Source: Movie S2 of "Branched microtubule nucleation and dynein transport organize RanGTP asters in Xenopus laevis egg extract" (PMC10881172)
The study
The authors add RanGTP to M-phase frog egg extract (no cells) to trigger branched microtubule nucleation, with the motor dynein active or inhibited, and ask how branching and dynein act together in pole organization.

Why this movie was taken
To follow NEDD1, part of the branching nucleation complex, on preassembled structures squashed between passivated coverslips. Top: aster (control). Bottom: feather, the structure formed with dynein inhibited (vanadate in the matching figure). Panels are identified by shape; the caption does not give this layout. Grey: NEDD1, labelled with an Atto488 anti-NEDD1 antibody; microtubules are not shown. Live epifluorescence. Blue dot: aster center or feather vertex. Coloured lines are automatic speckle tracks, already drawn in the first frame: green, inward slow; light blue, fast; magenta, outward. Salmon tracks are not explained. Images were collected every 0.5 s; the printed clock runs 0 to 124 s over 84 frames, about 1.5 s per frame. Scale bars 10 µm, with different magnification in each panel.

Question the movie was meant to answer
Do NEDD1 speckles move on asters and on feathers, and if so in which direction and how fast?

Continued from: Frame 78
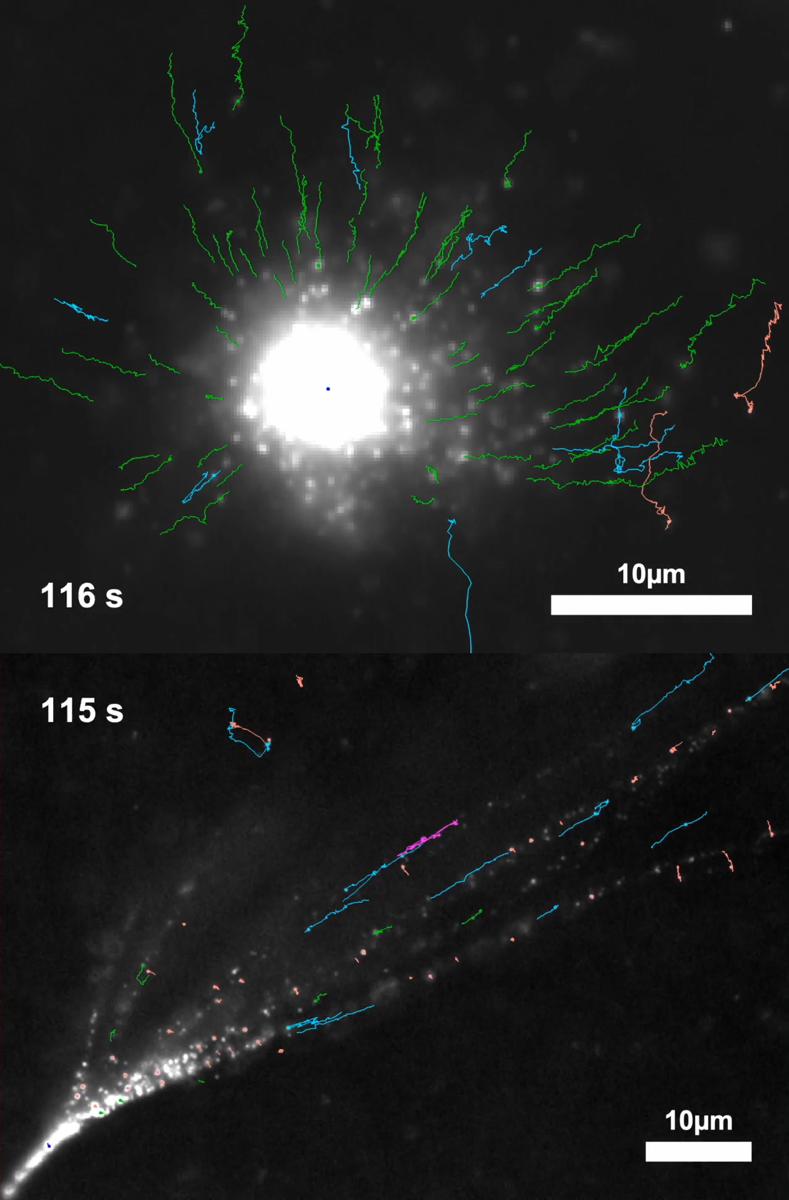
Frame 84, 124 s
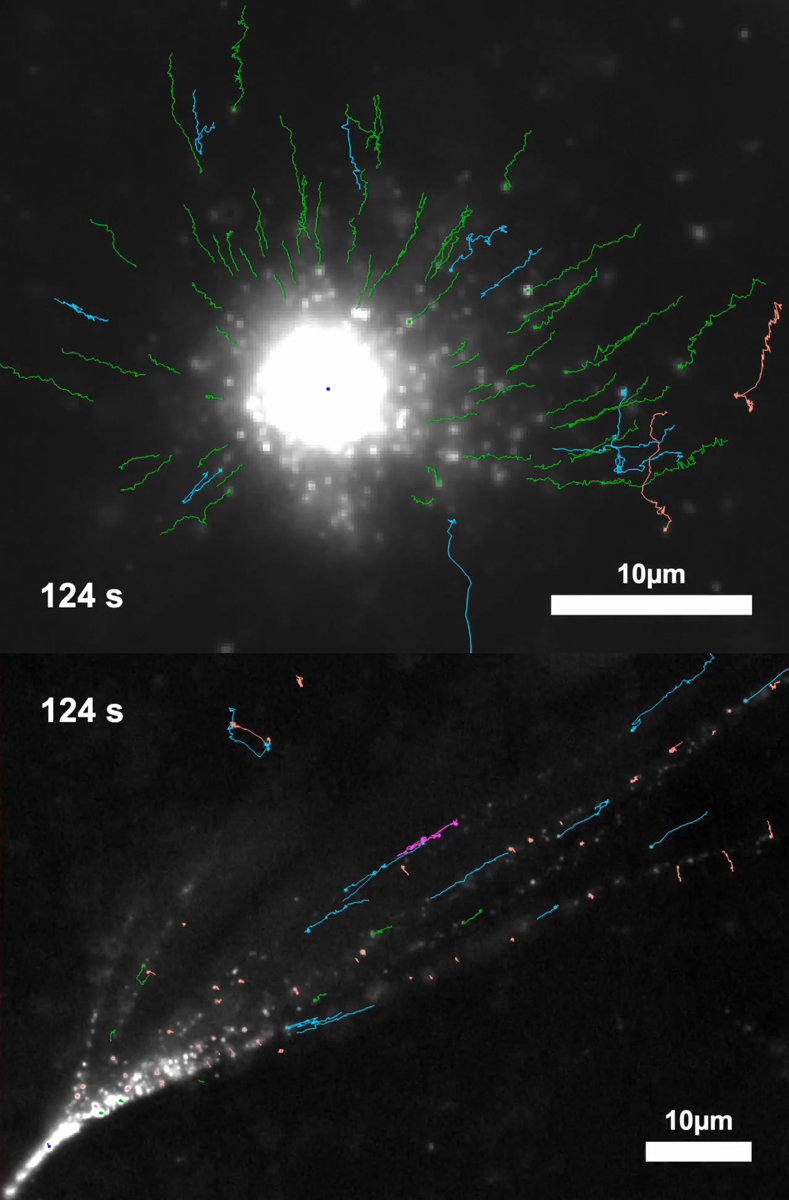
Slow poleward transport of NEDD1 continues in the aster to the end, still probably dynein-driven. The steady speckle moves on from about 11.8 to 11.2 µm out (nearly 4 µm/min). Its slow companion gains about 0.2 µm, a third near 15 µm about 0.35 µm, and one near 5.5 µm about 0.3 µm. In the pair roughly 4.5 µm out, the outer speckle jumps inward at about 117 to 118 s and the two then stay together as a tight doublet about 0.4 µm apart, as expected if minus ends gather near the pole, though overlap in projection is possible.

Directed motion seems to require attachment: a particle outside the array wanders about 1.5 µm farther from the pole before fading from focus. One fast-class spot shifts about 1 µm sideways rather than inward, so that class may include loosely held or mislinked particles.

Matched feather puncta remain fixed through 124 s. Slow inward transport thus dominates in the aster, whereas most feather NEDD1 stays docked, supporting a dynein requirement for the slow class. Fast movement survives the inhibitor: one outer speckle covers about 4 µm toward the vertex between 114 and 123 s (27 µm/min), while another moves roughly 2 µm outward over the last 10 s. Residual dynein or a kinesin-14 could drive the inward runs; the outward one needs a plus-end motor, diffusion or slippage.

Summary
RanGTP activates branching in this extract, and NEDD1 marks the nucleation complexes, probably at or near microtubule minus ends. From 0 s the aster holds NEDD1 in a dense core ringed by speckles, while the feather keeps it dense near the vertex and scattered along splayed bundles. In the aster, speckles on all sides of the core travel poleward until 124 s. One moves from about 17.8 to 11.2 µm from the center (about 3.2 µm/min), and another from about 16.6 to 13.5 µm (about 1.5 µm/min). Neighbours at different speeds, with some pauses and bursts, suggest that dynein hauls branching sites against local crosslinks or drag. Speed rises only modestly with distance, from about 1.7 µm/min near the pole to about 2.3 µm/min farther out, so distance alone does not set it. Two speckles near the core draw into a tight doublet, or overlap in projection, by 118 s. In the feather, most puncta I can match hold position to within about a micrometre throughout, so most NEDD1 probably stays where it docked when dynein is inhibited. A minority runs along the bundles in fast bursts separated by pauses.

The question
Yes, NEDD1 moves on both structures, but differently. Slow aster speckles move toward the center at a median of about 2 µm/min, mostly between 1.5 and 3 µm/min; the 0, 33, 66, 99 and 124 s frames show this clearly. In the feather, most NEDD1 does not move, which the same frames show, but single speckles run toward the vertex at about 14 to 27 µm/min for several micrometres, for example at 21 to 42 s, 57 to 70 s and 109 to 123 s. A few move outward, one by about 2 µm at 114 to 124 s. Inhibition therefore removes most slow, sustained transport and leaves a fast minority. The fast runs come close to single dynein-dynactin complexes, about 30 µm/min (PMC4158905), and exceed kinesin-14 HSET carrying tubulin, about 9 µm/min (PMC6037785). Incompletely inhibited dynein is thus one candidate, but no motor is labelled. The contrast supports a dynein requirement for slow transport, but it rests on one structure of each kind and on inhibitor specificity.

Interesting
1. Individual feather puncta persist in place for two minutes. In the companion movie of NEDD1 and tubulin speckles (Movie S3), both patterns shift inward at about 1 µm/min in the aster, and neither shifts measurably in the feathers. NEDD1 therefore probably stays bound to bundles that do not slide or flux, and in asters may ride on sliding microtubules. Sticking to the coverslip is an alternative. I am confident of the immobility, less of its cause. FRAP of NEDD1 and unsquashed feathers would test this.

2. Aster speckles become sparser above and to the left of the core, falling by roughly 40 to 50% between 0 and 116 s, less so to the right and not below, while the saturated core widens from about 6.0 to 6.4 µm. Transport may outpace new branching and feed the pole, but bleaching or loss of focus could explain much of it. Confidence is low. Dimmer, less frequent illumination and counts of new speckles, with and without augmin, would help.

3. Distal feather bundles sharpen between 33 and 99 s, and some tracks there run across the bundle. The arms are probably settling into the focal plane and shifting sideways, which could mimic NEDD1 appearance or movement; falling background adds to the sharpening. The fast runs follow the bundles past stationary puncta, so this does not explain them. Confidence is moderate. Simultaneous tubulin imaging with z-stacks would separate bundle motion from NEDD1 transport.

